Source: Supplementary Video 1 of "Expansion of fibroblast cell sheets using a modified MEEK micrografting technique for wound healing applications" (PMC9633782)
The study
The authors grow monolayer sheets of primary human dermal fibroblasts, release them from a temperature-responsive surface, place them on prefolded polyamide MEEK gauze, cut them into 3 × 3 mm square islands and stretch the gauze to 1:3, 1:6 or 1:9. Nylon dressing with an uncut sheet is the control.

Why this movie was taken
It is the 1:3 condition (about 2.2 mm between islands) of the cell-tracking experiment. Nuclei were stained live with NucBlue (bright spots in the greyscale image). The gauze lay cell side down in a culture dish and was imaged with a 10x objective every 10 min at 37 °C. The printed clock runs from 0 h to 71 h 10 min; the printed scale bar is 10 µm. The gauze weave may also be visible, out of focus.

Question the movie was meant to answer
How, if at all, do the positions of the cells at and around the edge of a sheet island change over about three days on this gauze?

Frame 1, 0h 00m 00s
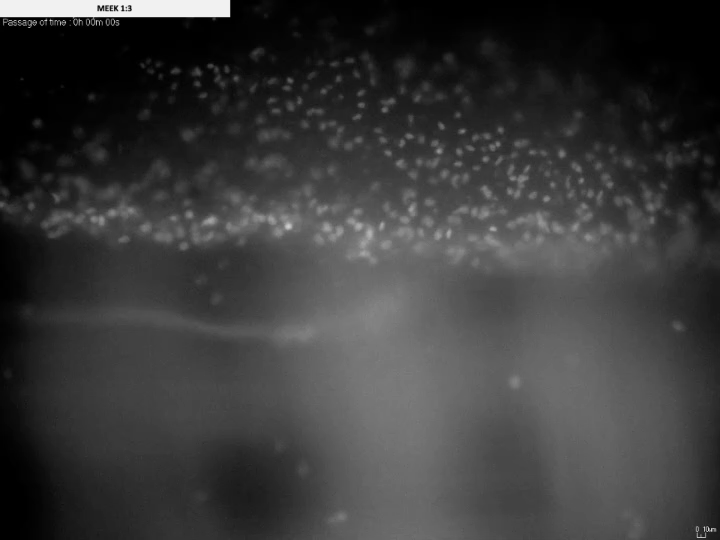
The system is an island of primary human dermal fibroblasts, cut from a monolayer sheet and carried on polyamide gauze. Fibroblasts in such sheets are held together by cell-cell contacts and the matrix they have secreted, and release from a temperature-responsive surface generally preserves both. Freed from that surface, actomyosin tension tends to make a sheet shrink and curl until it re-anchors. At a cut edge, cells lose neighbours on one side, and in other cultures this lets fibroblasts polarise, extend protrusions and crawl outward wherever they find adhesive support. The movie tests whether they do so here, across a gap of about 2.2 mm, onto gauze or the dish below. NucBlue binds DNA, so nuclei report cell positions, while cell bodies and protrusions stay unseen.

At the start the island is densely populated and ends at a fairly abrupt margin. Nuclei are most crowded and overlapping along that margin, probably because the edge has folded or retracted, though a tilted sheet seen partly edge-on could look similar. Sharp nuclei beside blurred ones show that the sheet follows an uneven surface. Beyond the edge, only a few blurred spots lie over the hazy gauze, possibly cells dislodged during cutting or expansion. No outgrowth can be judged yet.

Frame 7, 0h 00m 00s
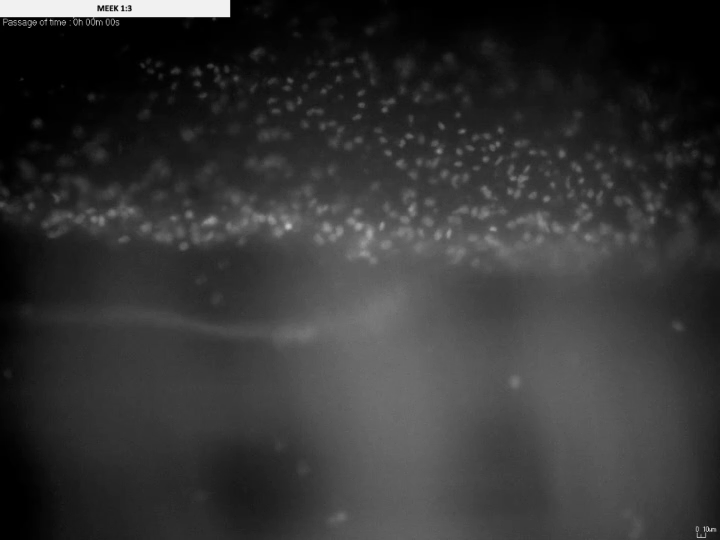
The fibroblast island has not changed: every nucleus I can match, in the crowded margin and in the sparser interior, sits where it was, and the few blurred spots beyond the edge have not moved. The clock still reads 0 h, so this is probably the same time point shown again, with no biological time elapsed. The stillness therefore says nothing about whether these cells are anchored, quiescent or about to migrate. The slight overall dimming is shared by the gauze haze and should not be read as loss of NucBlue or of cells. The crowded margin was thus already in place when recording began, leaving its origin, whether folding, retraction or tilt, unresolved. This frame can serve as the baseline against which any advance or retreat of the edge is measured.

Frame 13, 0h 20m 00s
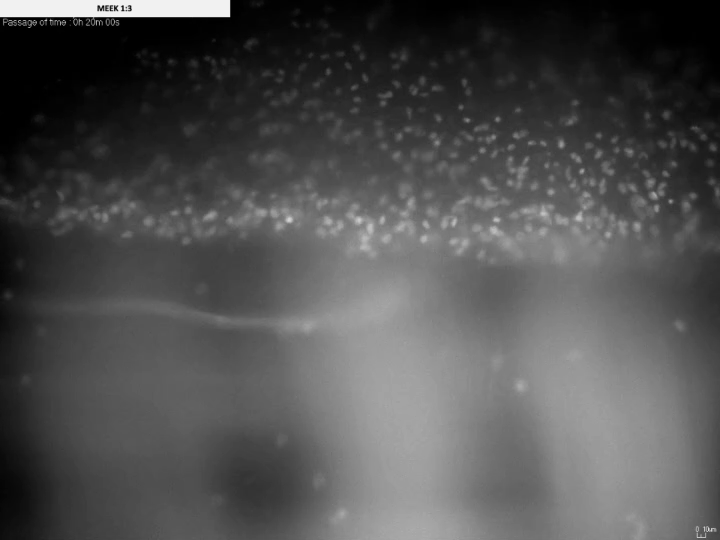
The fibroblast island shows no outgrowth in these first 20 minutes; graft and carrier are still settling. The crowded margin keeps recognisable nuclei in the same order and draws away from the gap, by about half a nuclear width at one end and a little over one at the other. The gauze fibre beyond it moves the same way by about one width. Carriage of the whole graft therefore explains part of the shift, but the graded remainder means the sheet is also turning or deforming on its gauze. Nuclei deeper in the island sharpen at one end of the sheet and blur at the other, which fits a tilted or flexing sheet moving through focus and supports the earlier suspicion of an uneven surface.

Beyond the edge, several faint spots become visible, and some move against the margin, one by about two nuclear widths outward and sideways. These are probably loose or weakly attached cells, some coming into focus or taking up more dye. No nuclei are seen leaving the edge to supply them. Released fibroblasts usually need time to rebuild adhesions before migrating, so an early lag would be unsurprising.

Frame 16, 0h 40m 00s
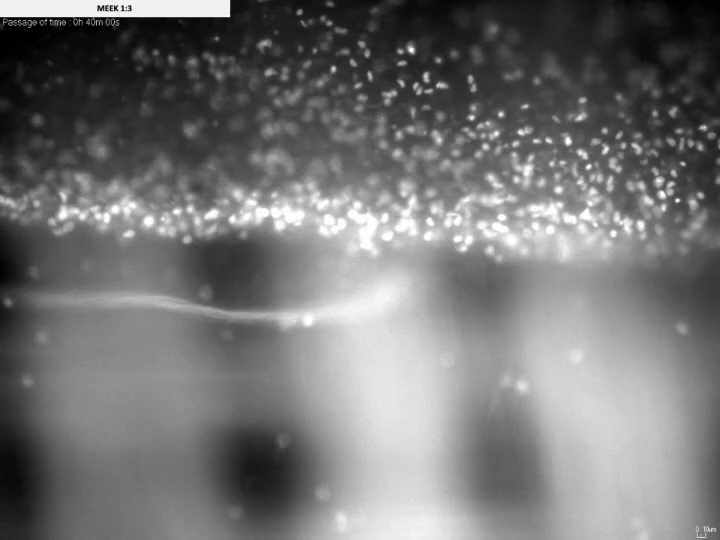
The fibroblast sheet still shows no outgrowth at 40 minutes. Its margin keeps the same outline, including a small cluster of nuclei protruding from it, and no nucleus leaves the edge. The sheet is deforming along its length: interior and margin nuclei near one end of the field slide sideways together by half to three-quarters of a nuclear width, while those at the other end hardly move. The gauze fibre meanwhile comes about half a width closer to the island, so sheet and carrier are shifting past each other. A flexing or relaxing sheet fits this; cells crawling independently would scatter in different directions.

Nuclei brighten steadily, which fits continuing NucBlue entry and DNA binding, but the gauze brightens too, so dye adsorbing to polyamide or a change in exposure or display could contribute. The margin looks fuller mainly because its nuclei now glare and merge, not because cells have accumulated.

Beyond the edge, several spots move one to three nuclear widths while others stay nearly still. The mobile ones are probably loose cells drifting or settling, and the steadier ones may be attached, though nuclei alone cannot show adhesion.

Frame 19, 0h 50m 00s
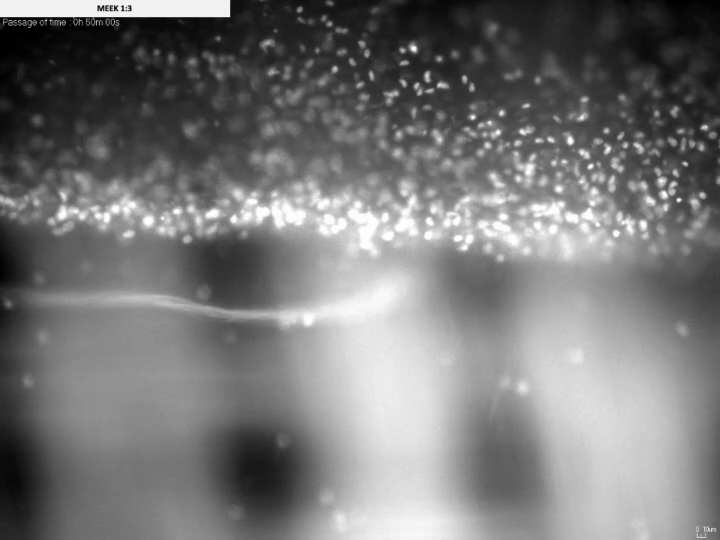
The fibroblast sheet is still adjusting on its carrier at 50 minutes, with no sign of migration. The margin keeps its outline, and the small protruding cluster of nuclei stays put. Interior and margin nuclei toward one end of the island creep sideways together by up to about a quarter of a nuclear width, while much of the crowded edge stays almost fixed. Such unequal but coordinated shifts fit cells still mechanically coupled in a slowly flexing sheet, though its cell contacts and matrix are not visible here.

Beyond the edge, a few faint, blurred nuclei each move about half a nuclear width, while several others hardly move. A pace of a few tens of micrometres per hour fits weakly held cells carried by medium, but crawling cannot be excluded. No edge nucleus is seen departing.

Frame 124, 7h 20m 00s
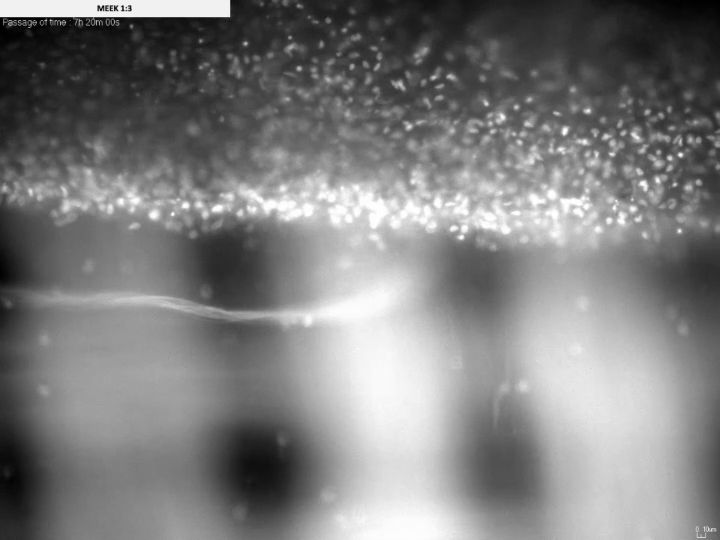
The fibroblast sheet is drawing in rather than spreading. Over six and a half hours the crowded margin retreats by about 7 to 17 µm, from under one nuclear width at one end to nearly two at the other, and faster early than late. The gauze fibre beyond it hardly moves, so the sheet is slipping on its carrier. The sheet also shifts along its own edge: the end that retreats most slides outward along the margin until about 3.5 h and then swings back, ending closer to the rest of the island than it began. Neighbouring nuclei keep much of their order. Shortening both inward and along the edge fits a coupled sheet contracting faster than its edge can anchor, and fibroblast sheets elsewhere shrink in both directions on release [PMC13274700]. Some of the shift could be tilting, because interior nuclei move unequally and change focus. The protruding cluster no longer stands out; a few dim nuclei lie just outside the margin there, and I see none crawl away.

Most nuclei beyond the edge hold position for hours, and one that shifted about two nuclear widths did so early and then stopped. These cells have probably settled or lodged on the gauze. Several look dimmer, which focus or dye loss could explain.

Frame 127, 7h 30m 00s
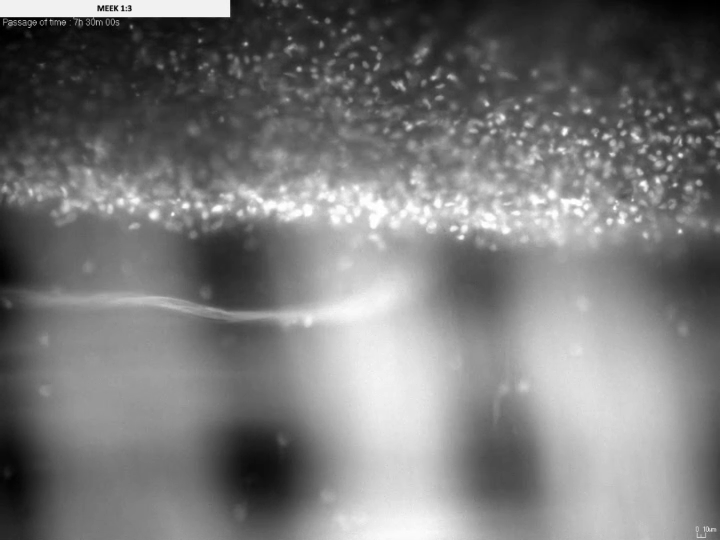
The fibroblast sheet does not visibly change over these ten minutes: nuclei along the margin and inside the island keep their positions, and none leaves the edge. This fits the slow retreat described earlier. One to two nuclear widths over six and a half hours averages only a few hundredths of a nuclear width per ten minutes, too little to see here. The stillness therefore cannot tell whether the sheet is still shortening or has re-anchored, but it does argue against a sudden recoil or detachment now.

The nuclei beyond the edge are more informative. They also hold position, including a pair close together over the gauze, whereas some isolated nuclei moved a nuclear width or more within ten minutes during the first hour. This strengthens the view that these cells have settled or lodged, though nuclei alone cannot separate adhesion from passive trapping.

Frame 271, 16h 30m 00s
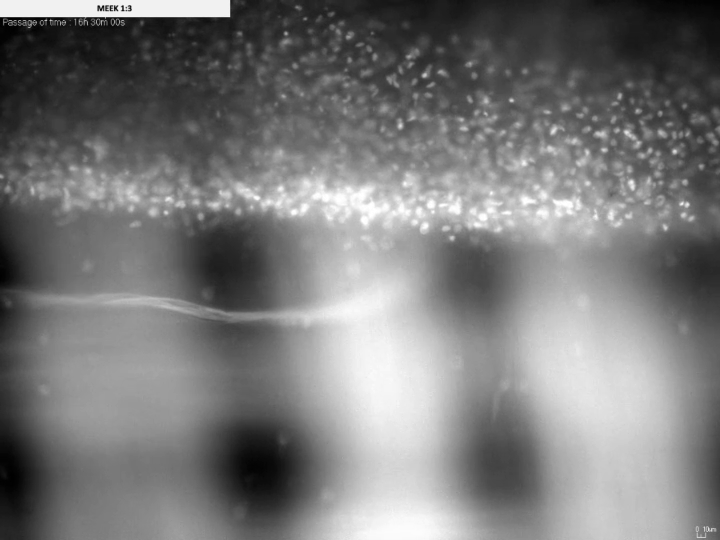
The fibroblast sheet is now moving mainly along its own edge, still without outgrowth. Retreat from the gap has almost ended: over nine hours the margin draws back by less than half a nuclear width, most of it before about 12 h. Edge nuclei instead slide together toward the quieter end of the island, by about one to one and a half widths where the sheet moves most and by very little at the other end, continuing the swing back that began around 3.5 h. The slide stops near 15.5 h and begins to reverse. The gauze fibre stays put. A graded, collective shift of this kind fits a coupled sheet shortening along its margin while friction or adhesion holds one end, although nuclei cannot show force or anchorage. Fibroblasts migrating freely in other cultures commonly cover tens of micrometres or more over such a period, so poor adhesive support or sheet cohesion may be holding edge cells back.

Beyond the edge, most nuclei hold position. A few faint spots just outside the margin could be cells leaving it, but drift into focus is as likely, since I cannot trace them to edge nuclei. Many nuclei dim and blur, which fits bleaching and defocus; cell loss cannot be inferred.

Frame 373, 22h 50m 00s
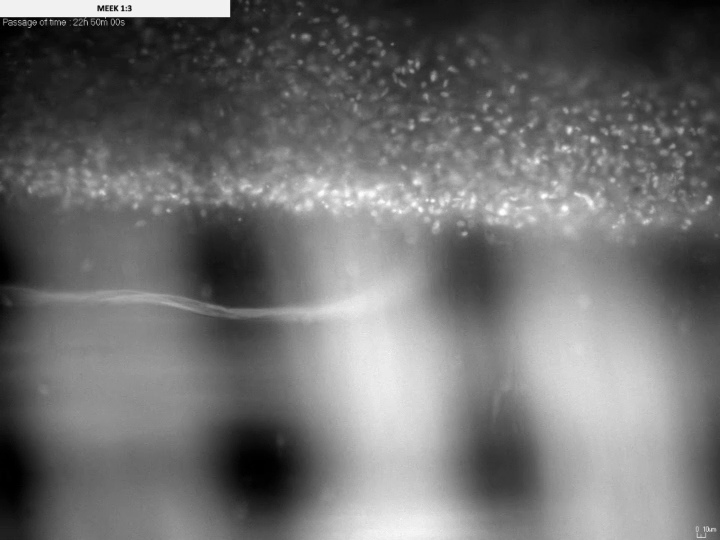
The fibroblast sheet has reversed and is stretching back along its own margin, again without spreading onto the gauze. From about 15.5 h edge nuclei move together in the direction opposite to the previous slide, by two to two and a half nuclear widths at one end of the field but only about a third of a width at the other. The gauze fibre shifts far less, so the sheet slips relative to it. The drift is steady, about 3 µm per hour where it is fastest. Net retreat from the gap is negligible once the fibre's slight shift is allowed for.

Interior nuclei near the fast end move with the margin, and neighbours keep their order, so this is a sheet being strained as one layer rather than cells crawling separately. It is probably being pulled by contraction outside the field or recovering as its own tension slackens; uncurling or tilting of the edge could also spread nuclei apart in projection. One compact group of margin nuclei becomes a curved line as it moves, perhaps along a fold.

Most traceable nuclei beyond the edge stay in place, although several fade. I see no edge nucleus separate, so collective deformation still explains more than individual crawling.

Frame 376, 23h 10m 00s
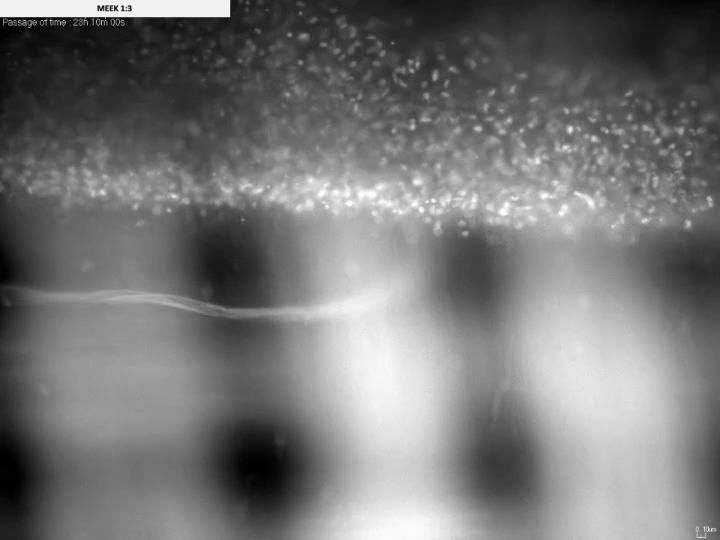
The fibroblast sheet is almost at rest over these 20 minutes, without outgrowth. Margin nuclei keep their order and shift by less than a tenth of a nuclear width, partly still in the direction of the recent slide, while the gauze fibre stays put. That is slower than the pace of the preceding hours, so the stretch along the margin may be running out of drive, although a shift this small is near the limit of measurement. There is no sign of a sudden rupture or recoil. The curved line of nuclei keeps its shape for now.

Traceable cells beyond the edge hold position, and none departs the margin. A faint elongated form far out in the gap is also unchanged; NucBlue should not outline a cell body, so it is more likely gauze or debris than a spreading fibroblast. The gauze haze changes in brightness, which says nothing about cell number.

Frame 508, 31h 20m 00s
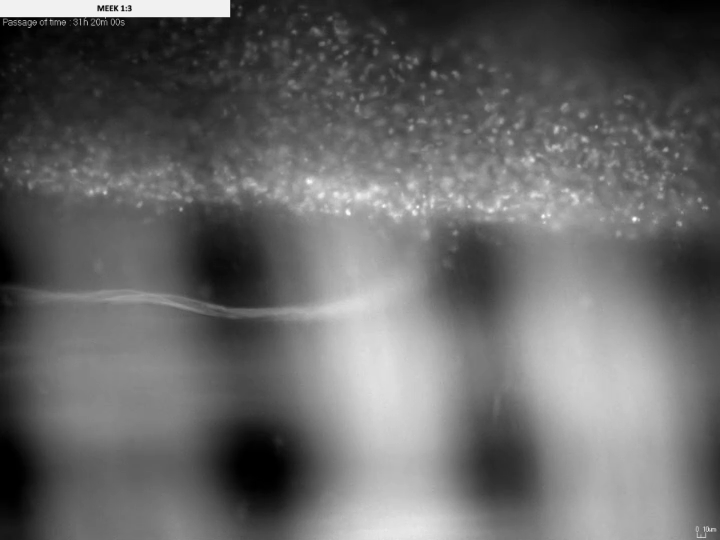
The first nuclei now step out of the island. Just after 28 h a nucleus appears beside a bright margin nucleus and moves about two nuclear widths into the gap within half an hour, then wavers between there and the edge. A second emerges at the same spot between 29 and 30 h and by 31 h lies about three widths outside. The bright nucleus they leave behind lengthens shortly before the first appears, so an overlapping neighbour sliding free, or a division, could have supplied it. Their stepwise, independent movements contrast with the collective shifts before, and fit fibroblasts testing footholds beyond the edge after more than a day's delay. Passive loosening cannot be excluded, because cell bodies are not clearly visible.

The sheet meanwhile reverses again along its margin. Edge nuclei slide back by up to a little over one nuclear width in the part that had stretched, while the far end creeps slightly the opposite way, so the margin shortens. Net movement toward or away from the gap is under half a width, and the gauze fibre stays put. The curved line of nuclei loses its shape, so any fold there was not stable. Small, very bright nuclei along the margin could be condensing in dying cells or simply better focused; NucBlue cannot show viability.

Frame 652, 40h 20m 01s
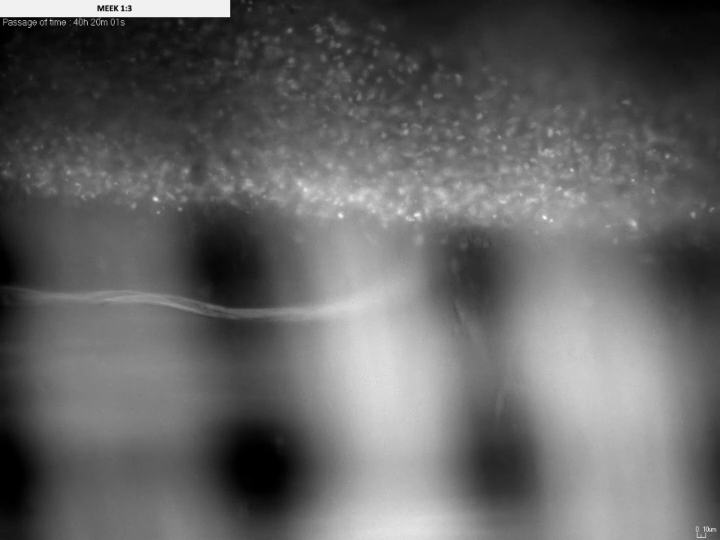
Outgrowth begins in earnest, with a spindle-shaped cell leaving the island. The two nuclei already outside stay within a few nuclear widths of the margin. One holds its place for most of the interval, while the other ventures outward until about 38 h and is back at the edge by 40 h. From about 34.5 h thin parallel streaks lengthen from the margin beside them. At 38.5 to 39 h an elongated body separates at their tip and advances about 55 µm by 40 h 20 min, nearly 30 µm per hour, along the line of the streaks. A tapered body moving along its own axis fits a polarised fibroblast crawling over gauze filaments or matrix, made visible by weak cytoplasmic dye, autofluorescence or its blurred nucleus. Matrix strands under tension might look like the early streaks but would not travel as a compact body. The older elongated form farther out stays where it was, so it did not arrive by this route.

The sheet has stopped retreating over most of its length: edge nuclei shift outward by up to about half a nuclear width, mainly after 36 h, and up to about two-thirds along the margin, while the gauze fibre holds still. Slackening contraction or outward pull would both fit.

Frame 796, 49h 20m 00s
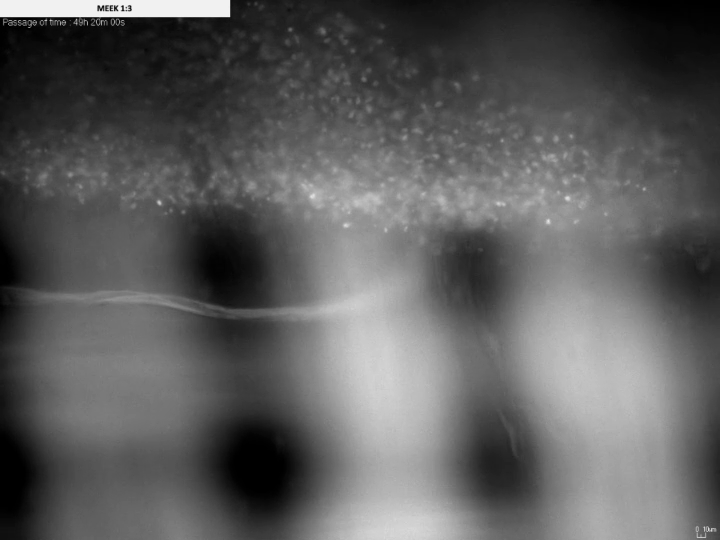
Two fibroblast-like bodies now crawl away from the island, one behind the other. The leading spindle travels roughly 145 µm in nine hours, about 16 µm per hour, crossing from a gauze opening onto bright gauze where it is hard to see. The follower, led by the nucleus that had waited just outside the margin, starts out after 40 h. Near 43 to 44 h a thin, taut line links it to the leader's position. At about 44 h 20 min its nucleus jumps roughly 45 µm forward within half an hour, then resumes a slower, halting advance. Such a jump fits a stretched fibroblast whose rear grip lets go, although a second body coming into view could mimic it.

The older strand farther out is moved as the leader reaches it. It bends from about 42.5 h, swings around between 44 and 46 h, and comes to rest about 40 µm farther out and curved. It therefore looks like a passive thread or trapped cell dragged by the passing cell, and its displacement shows that the traveller exerts force.

Edge nuclei shift outward by a few micrometres to nearly one nuclear width while the gauze fibre stays put, so the sheet is relaxing toward the gap. Further streaks and a compact body appear just outside the margin from about 46 h.

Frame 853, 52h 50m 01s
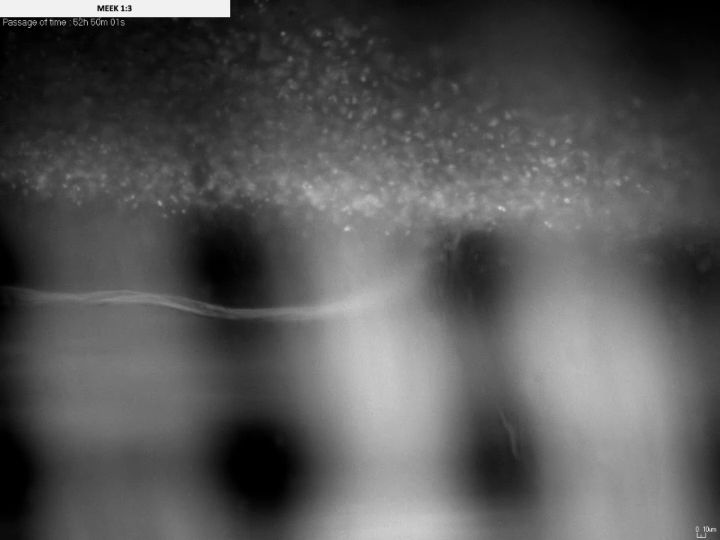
Both travelling cells keep moving outward while the island's edge puts out a new projection. The leader advances about 70 µm over the bright gauze, roughly 20 µm per hour, with a thin process trailing behind it. The follower moves about 60 µm: it creeps beside the opening until about 52 h, nearly disappears against the gauze, then reappears about 25 µm farther on. This alternation of slow creeping and quick advance fits fibroblasts gripping, stretching and releasing. The curved strand between their paths does not move at all, which supports reading it as passive.

From about 51 h an irregular, branched projection develops at the margin over the gauze opening, beside short streaks pointing into the gap. It is probably one or a few edge cells extending along the route taken by the earlier ones, though matrix being pulled or unfolded could look alike. Nearby edge nuclei shift outward by up to about a third of a nuclear width while the gauze fibre holds still, fitting slow collective relaxation or outward pull.

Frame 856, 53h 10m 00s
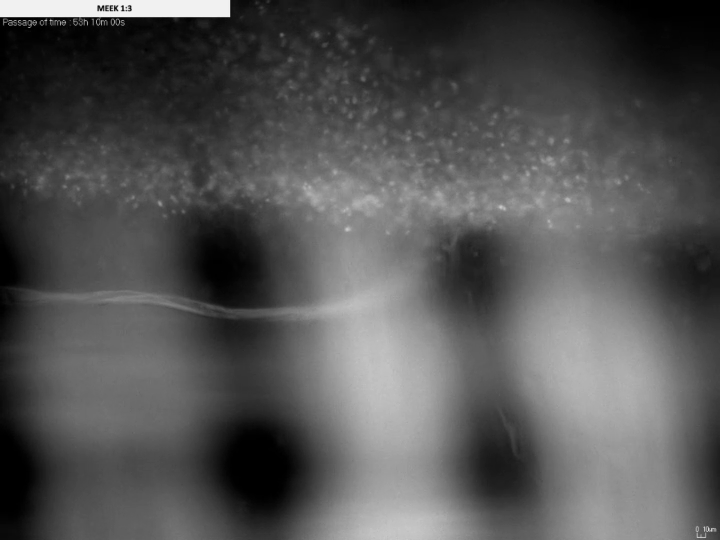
The fibroblast island holds nearly still over these 20 minutes. The branched projection at the margin keeps its form, as do the short streaks beside it, so it is not a brief change of focus. Such persistence fits edge cells holding an extension under tension, but pulled or unfolded matrix would be just as stable. Edge nuclei beside it keep their order and move by no more than about a tenth of a nuclear width, and none passes into the projection.

The two cells already out in the gap shift outward by only a few micrometres, if at all. At their recent pace of some 15 to 20 µm per hour they should cover about 5 to 7 µm, close to what can be measured on blurred bodies, so this interval neither shows a pause nor excludes one. The curved strand stays exactly in place, as expected of a passive thread.

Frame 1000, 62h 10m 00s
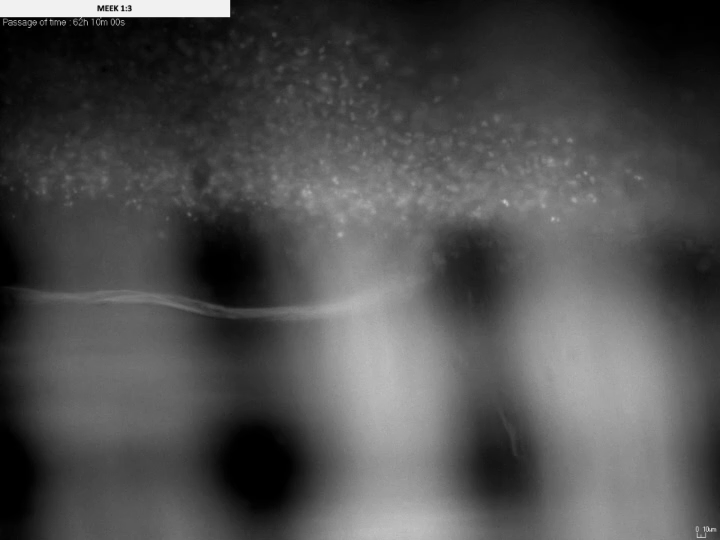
One fibroblast crosses the visible gap while the edge extends and then recoils. The leading body keeps crawling over the gauze at roughly 20 µm per hour and leaves the field by about 60 h, some 300 µm beyond the margin. The follower advances until about 56 h, then drifts back by roughly 30 to 40 µm, so outward migration is not steadily directed. The curved strand never moves.

At the margin, the branched projection lengthens by a few tens of micrometres until about 57 h, a pace that suits protruding fibroblasts, and vanishes within half an hour by 57 h 45 min. Compact bodies appear just beyond its former tip, and one draws back toward the margin by about 60 h and then lingers outside it. As the projection disappears, edge nuclei beside it, steady until then, snap inward by over half a nuclear width by about 59 h and hold, while the gauze fibre stays put. That order suggests an outward grip or tether gave way and sheet tension took up the slack, perhaps as a cell detached and rounded, although matrix snapping or a shift out of focus could look alike.

Elsewhere the edge continues to relax outward by up to half a nuclear width.

